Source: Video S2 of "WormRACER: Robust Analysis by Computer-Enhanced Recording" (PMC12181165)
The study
The authors present software that finds the outline of each C. elegans in a video, follows many worms at once and measures size, speed and body bending. They test it against a commercial tracker.

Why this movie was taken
It is an example input recording, also used for the figure on how the software handles worms that touch one another or themselves. The worms are wild type (N2), day 1 adults, untreated, on an unseeded agar plate flooded with 1 ml of M9 buffer and left for a minute before filming. Single greyscale view from a WormLab microscope camera; no fluorescent marker, no tracking overlay, no printed clock or scale bar. If it is the swimming video, frames are about 0.07 s apart, for 30 s.

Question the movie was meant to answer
How do the individual worms move and bend over time, and when can each be outlined separately from other worms?

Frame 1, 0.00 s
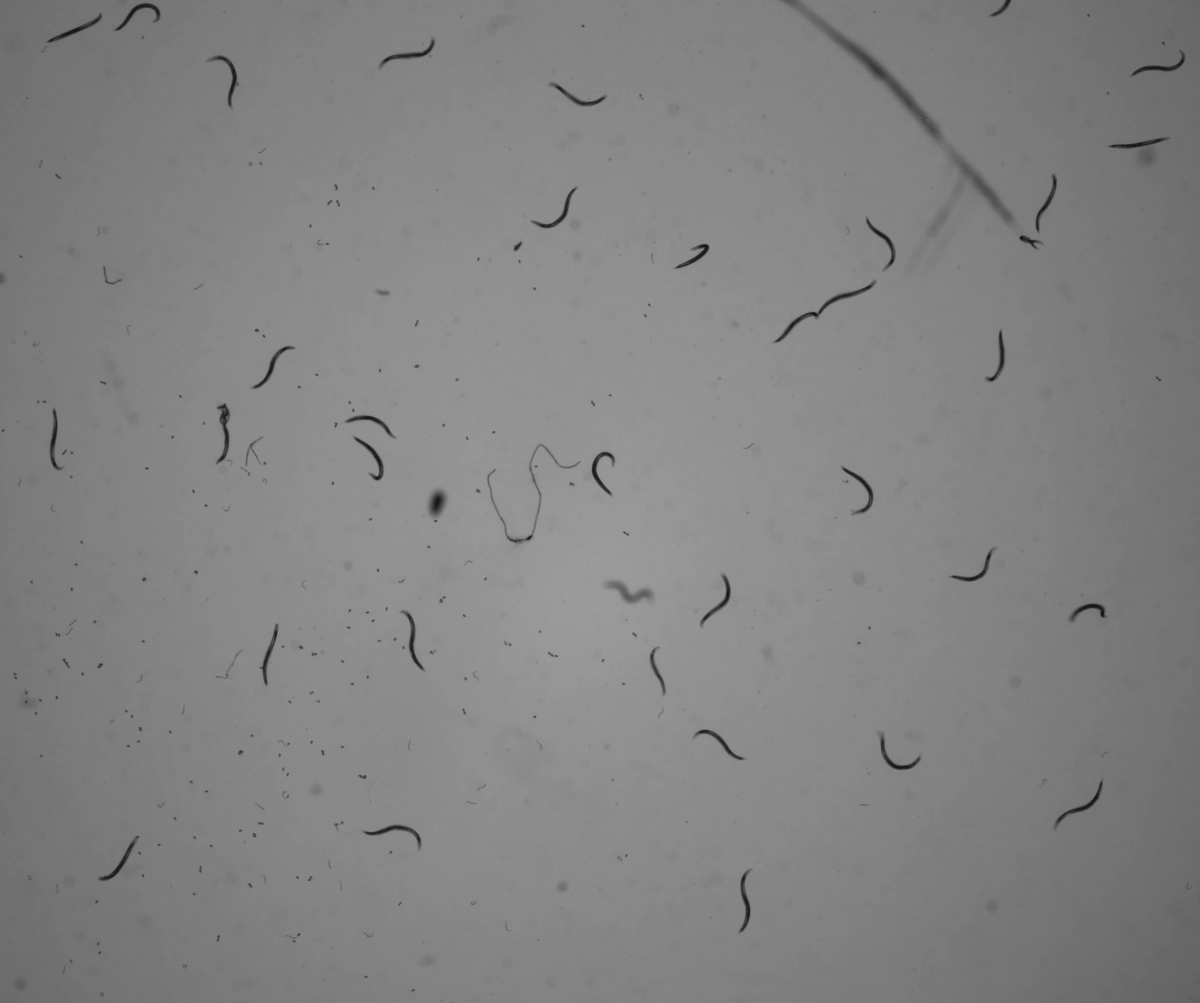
Each dark curve is a day 1 adult C. elegans, visible because its gut and tissues absorb and scatter the transmitted light. The body is a pressurised tube in an elastic cuticle, bent by dorsal and ventral rows of body-wall muscle. From other work, cholinergic motor neurons contract one side while GABAergic neurons relax the opposite side, and stretch feedback helps pass each bend along the body. On agar this gives slow, S-shaped crawling; in liquid, where resistance is low, adults switch to long-wavelength, mostly C-shaped thrashing at roughly 2 cycles per second. The recording tests how each worm's bending and travel can be followed, and when contact prevents separate outlines.

The roughly thirty adults are caught at different points of their bending cycles, with no sign of synchrony: some form open Cs, others shallow Ss, and a few are nearly straight. The many single-arc bodies fit swimming in the M9, though one frame cannot show rhythm or direction. One worm is folded into a tight hairpin, probably an extreme bend or a turn, bringing its body nearly against itself. Two others meet end to end, forming one continuous silhouette, with a third close by. Most are well spaced, so they should be separable now.

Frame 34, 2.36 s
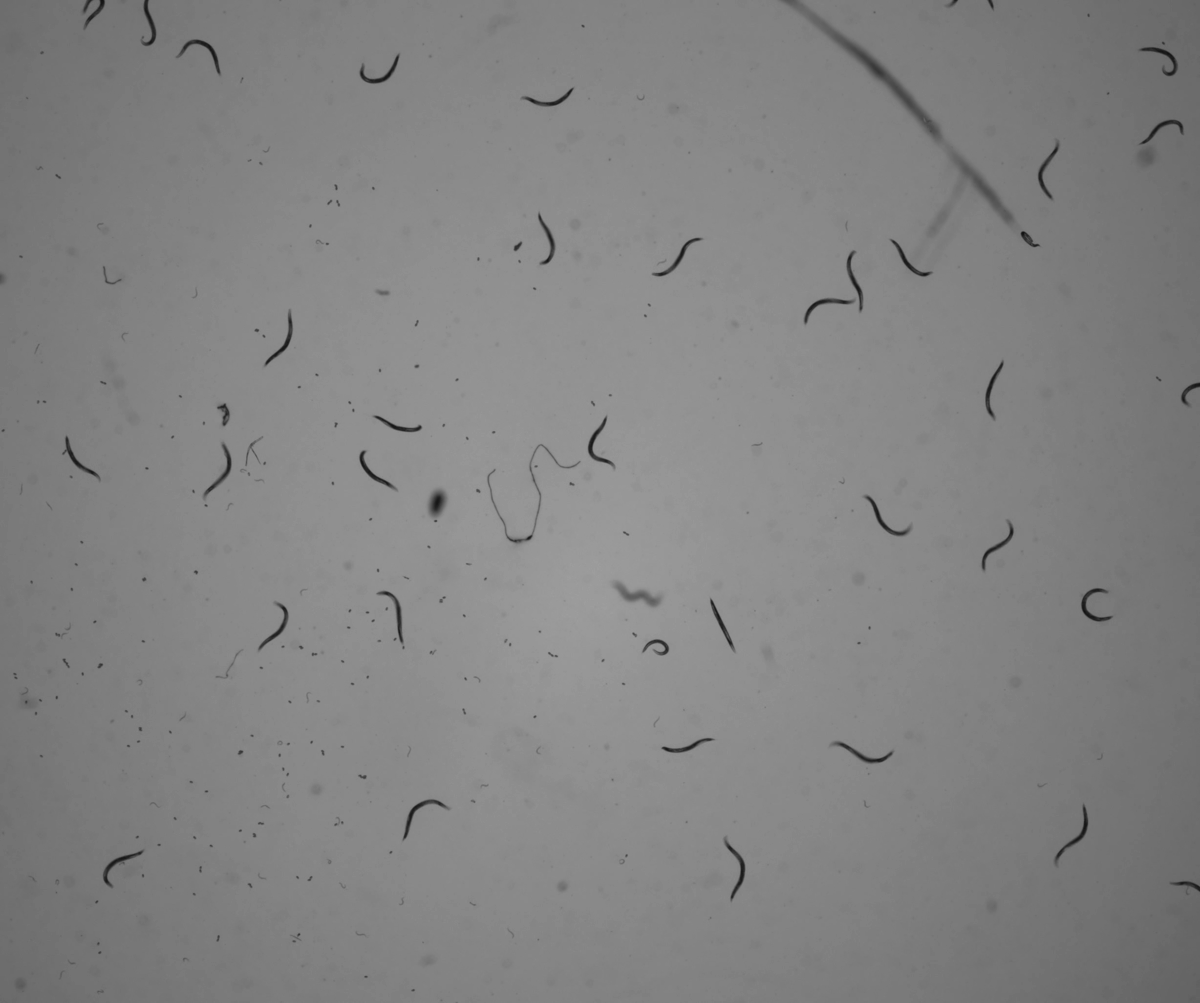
The adults are swimming: steady ones flip their curvature about every 0.3 s, a typical full beat taking about 0.64 s (1.6 Hz), yet most travel less than a body length. Rapid alternation of dorsal and ventral contraction probably drives this, with much of the effort spent moving fluid sideways.

The hairpin worm is straight by 0.6 s and resumes ordinary bends, so its fold was brief. The adult beside the thin fibre curls near 1.0 s, stays looped until about 1.9 s and then uncoils. That is roughly three ordinary half-beats, so one side's contraction can be held well beyond its normal turn. A smaller worm curls, straightens and curls again; deep bends may reorient them.

Contacts are equally fleeting. The end-to-end pair parts, nears and parts again, and another neighbouring pair meets in a T and separates, with no sign of attachment. One blurred worm keeps several short waves and creeps slowly, probably crawling against a more resistant surface in another focal plane.

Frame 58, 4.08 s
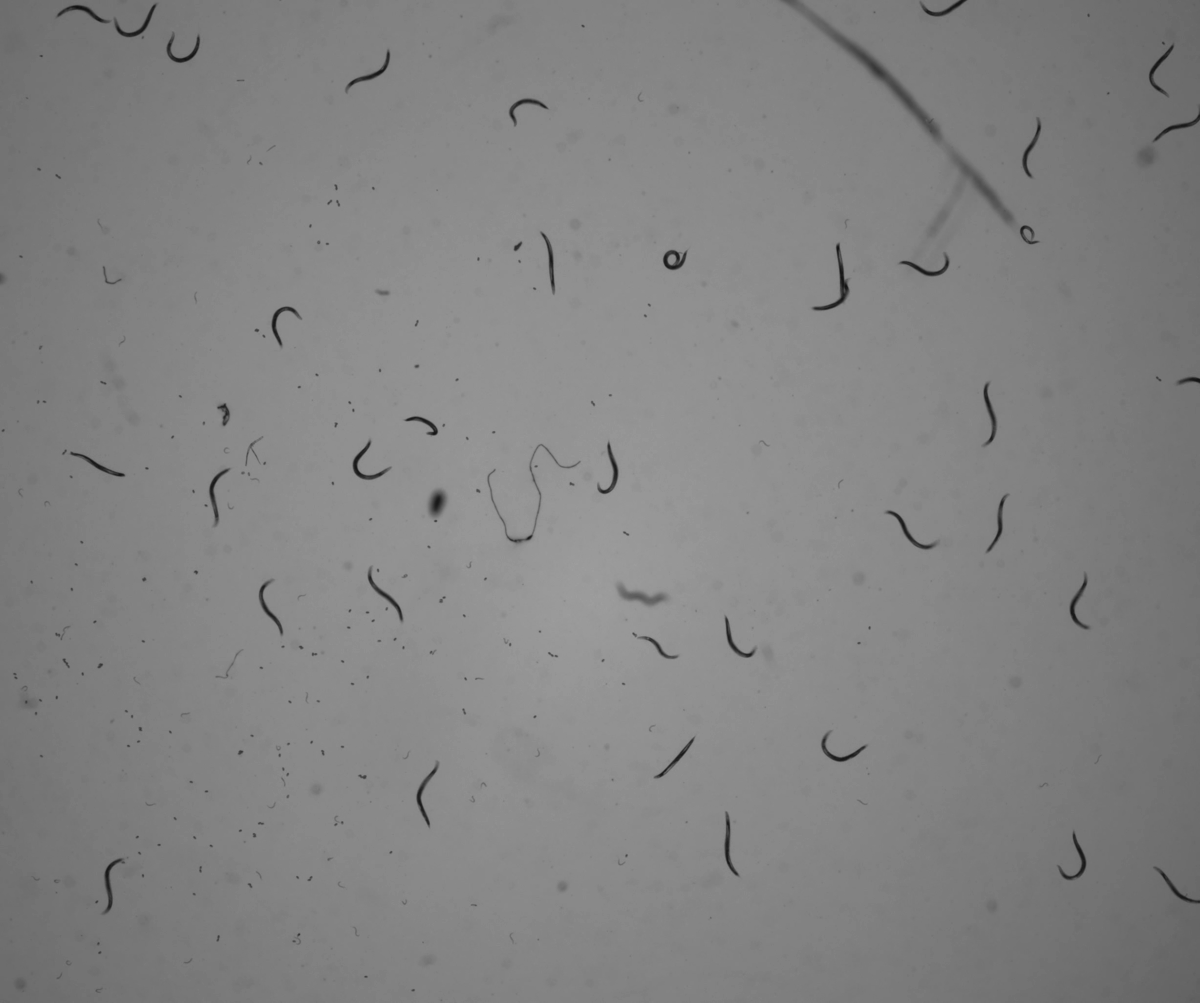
The thrashing rhythm persists, and its alternation now shows: the adult beside the blurred worm bends to opposite sides in turn at 2.65, 2.86, 3.22 and 3.51 s, then passes nearly straight before bending again. A full beat of about 0.6 s, or 1.6 Hz at the assumed frame rate, fits alternating dorsal and ventral contraction.

Another adult hooks at 2.65 s, reopens, then coils progressively from 3.51 s into a closed ring by 4.08 s. One side's muscles probably stay shortened along most of the body, overriding the usual alternation; whether this is a reorienting turn is unclear.

Not every contact is fleeting: two adults stay touching or crossed from about 3.2 s, forming Y, X and J silhouettes. Both keep bending, so they probably slide over each other without contact stopping the motor rhythm. This pair and the ring are hard to outline here. The blurred worm still undulates slowly, almost in place.

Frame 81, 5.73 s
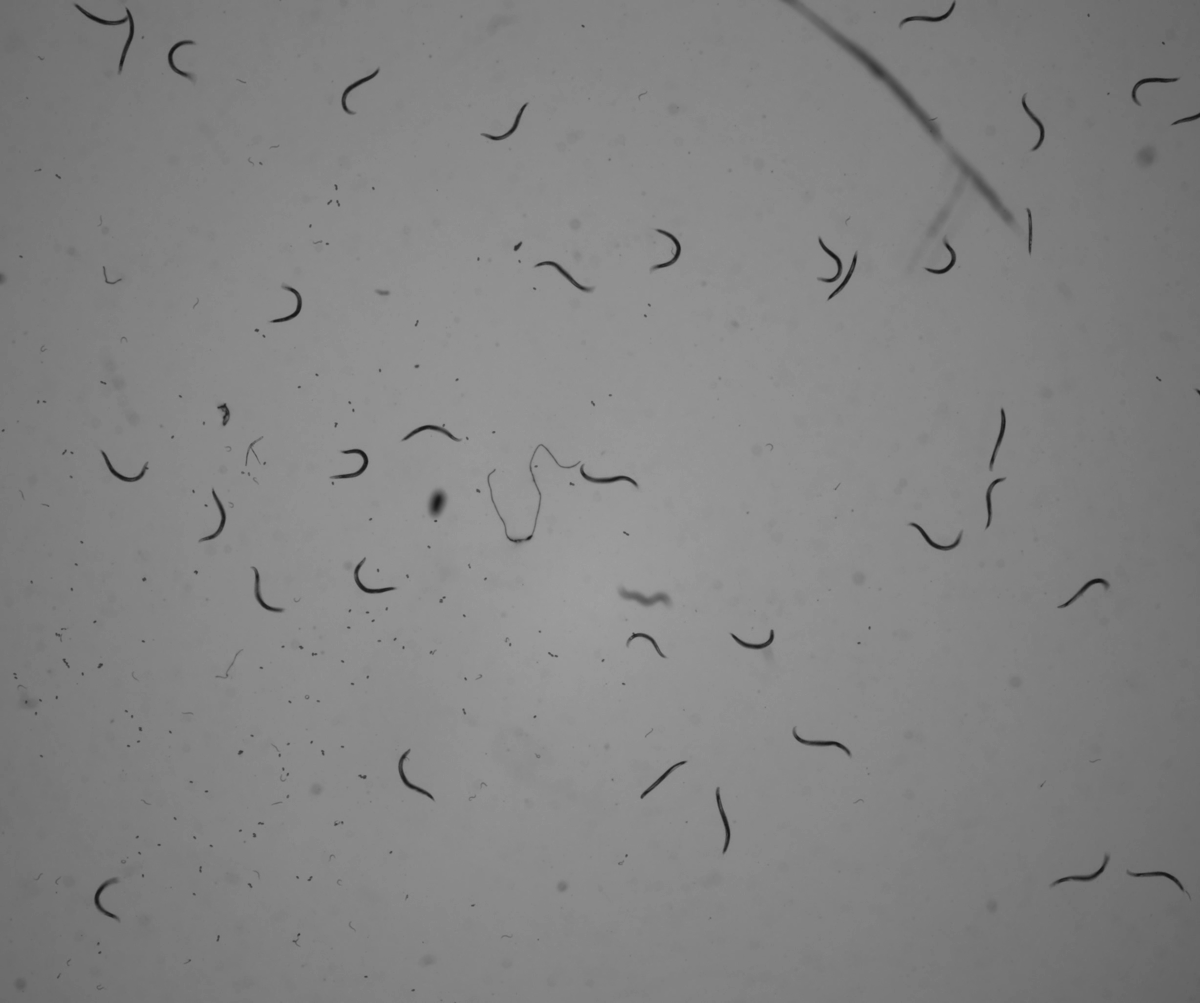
The coiled adult releases its bend and resumes swimming: its ring persists through 4.65 s, one end straightens by 4.87 s while the other stays looped, and it passes through an S at 5.16 s to an open C at 5.73 s. Coiling thus looks like a temporary motor state, probably sustained one-sided contraction that relaxes unevenly along the body. A smaller ringed worm near the scratch also uncoils, ending nearly straight.

Two other deep bends now support reorientation. The adult beside the thin fibre curls at 4.37 s and its body axis lies roughly a quarter turn away by 4.65 s; another folds into a hairpin around 4.87–5.16 s and reopens at a new angle. Travel direction afterward is not yet clear.

Within the contacting pair, one adult loops and reopens against its neighbour, so touch does not abolish bending. By 5.73 s they lie side by side, barely separable, while the upper-left pair touches again. The blurred worm has hardly moved.

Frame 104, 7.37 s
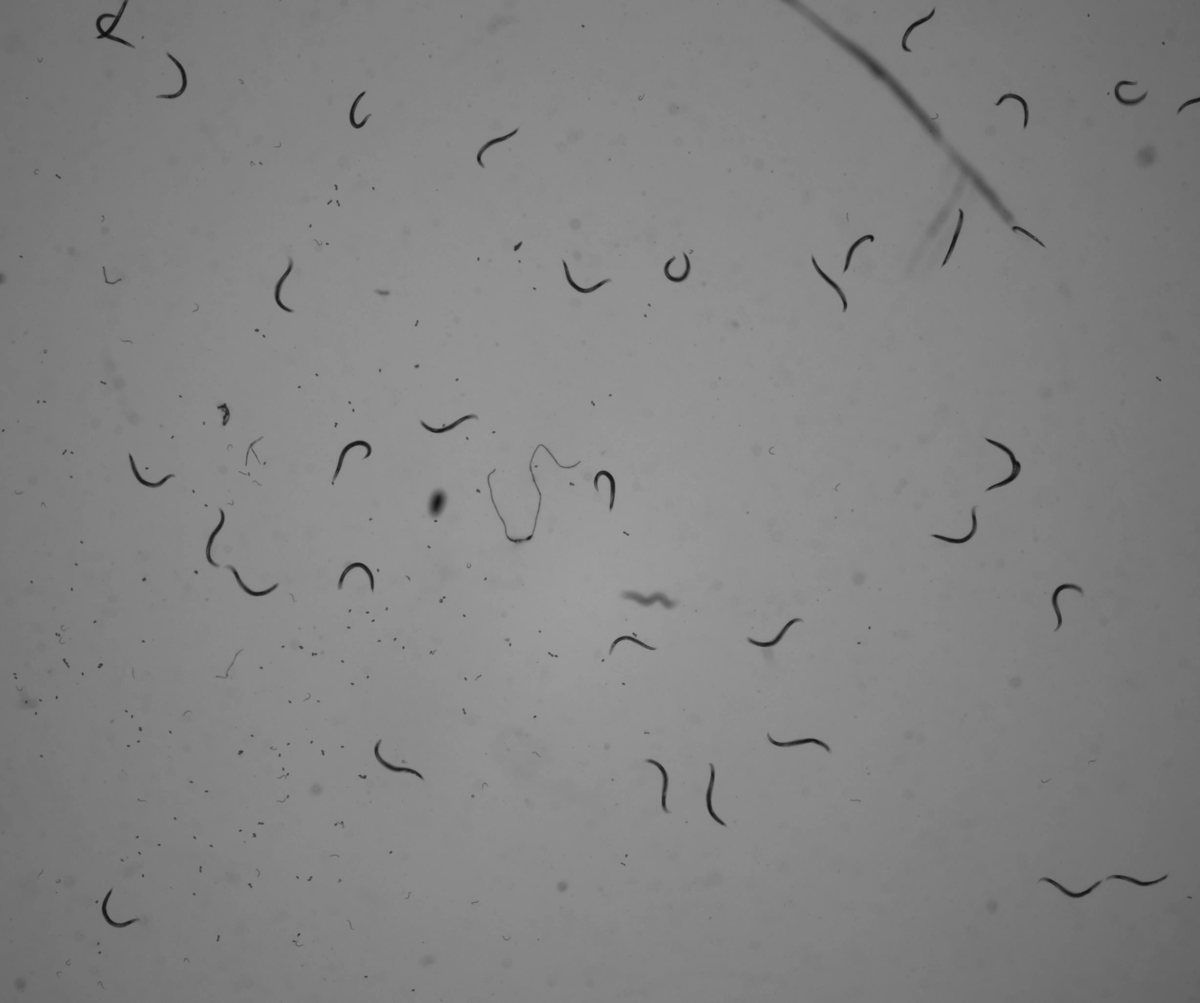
Alternating dorsal and ventral contraction now shows as a sustained rhythm. The adult below the right-hand pair reverses its bend at every look, completing three cycles in 1.64 s, about 1.8 Hz at the assumed frame rate. It shifts by less than half a body length, so vigorous bending buys little travel here.

The small adult near the scratch folds tightly by 6.01 s, stays compact through 6.80 s and reopens at a clearly different angle by 7.37 s. A repeat of its earlier ring, this supports coiling as a recurring reorienting state, though its command is unknown. The worm beside the fibre shortens sharply near 6.80 s, then forms a hairpin; its body probably tilted out of plane, hiding some curvature.

The right-hand pair progresses from end contact to overlap, merging into one silhouette by 7.37 s as both keep bending. The side-by-side pair repeatedly touches and parts, while the upper-left pair stays entangled: contact has not visibly halted their motor rhythm.

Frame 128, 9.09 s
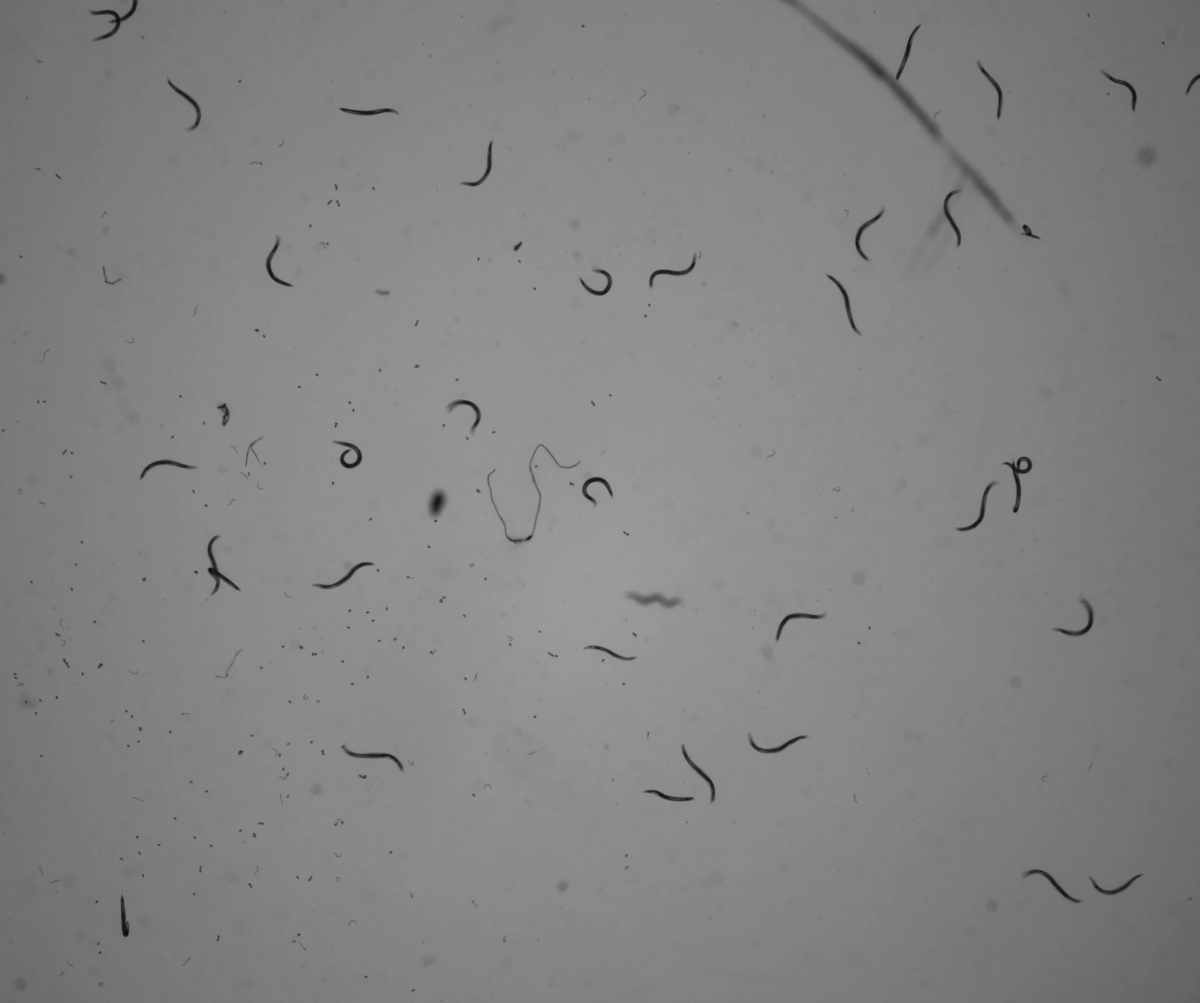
Coiling now looks like a deep bend that adults make repeatedly, rather than a single turn. The adult right of the upper-centre swimmer, ringed at 7.37 s, opens nearly flat by 7.95 s, recoils and stays ringed from about 8.3 to 8.81 s, about two ordinary half-beats, then opens into an S by 9.09 s. One-sided contraction is probably held there beyond its usual turn. Another adult, left of the dark blob, loops at 7.6 s, bends once to the opposite side near 8.4 s and loops again at 9.09 s. Its rings thus sit inside a slow alternation and do not replace it.

Reorientation follows some deep bends: the left adult of the lower central pair curls, folds near 8.52 s, and lies about a quarter turn away by 8.81 s. The bottom-left adult also coils, near 7.9–8.2 s, but by 9.09 s looks short and straight, probably rolled so that its bending plane lies edge-on. The small worm near the scratch folds again.

In the crossed right-hand pair, one adult rings beside its partner, while a third keeps thrashing nearby. The left pair goes from end contact to crossing, so both pairs resist separate outlining.

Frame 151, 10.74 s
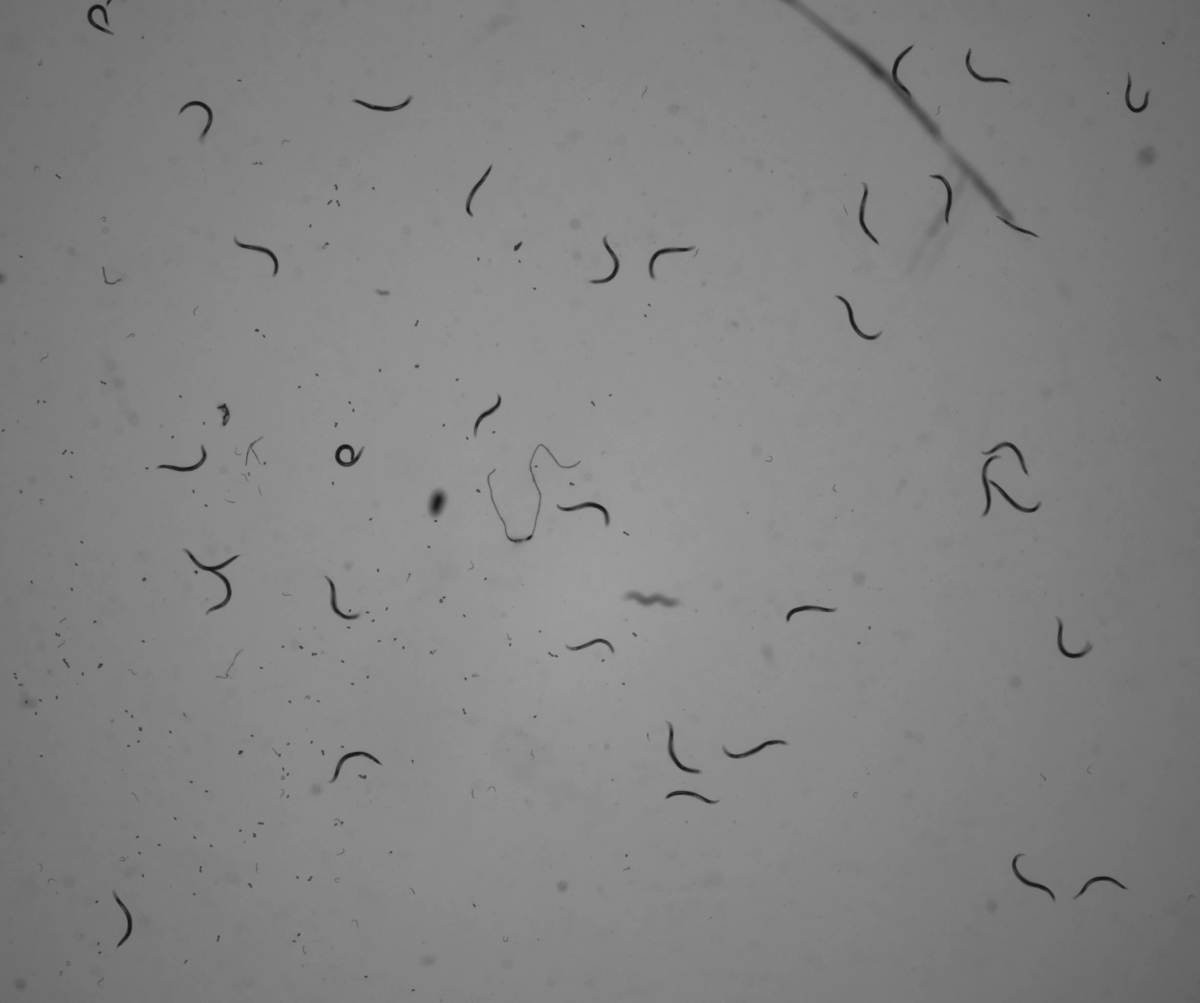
The adults keep alternating dorsal and ventral contraction: the swimmer at upper left, well above the left crossed pair, bends to opposite sides in turn from 9.09 to 10.74 s. Its beat takes about 0.64 s (1.6 Hz) and carries it only about a third of a body length.

The adult left of the dark blob alternates too, but lopsidedly. It uncoils by 9.5 s, bends the other way into an open hook near 9.95 s, passes through an S and closes into a ring by 10.67 s. Three closures have now come about 1.5 s apart, each pair separated by a single opposite bend, so they fall on the same side of its body. Its rhythm probably continues slowly, with one side contracting far more deeply than the other.

The bottom-left adult stays short and straight until 9.67 s, then shows ordinary curvature, which supports an edge-on view rather than relaxed muscle.

The third swimmer joins the right-hand pair around 10.1 s, and the left pair stays crossed. All keep bending, but their outlines merge.

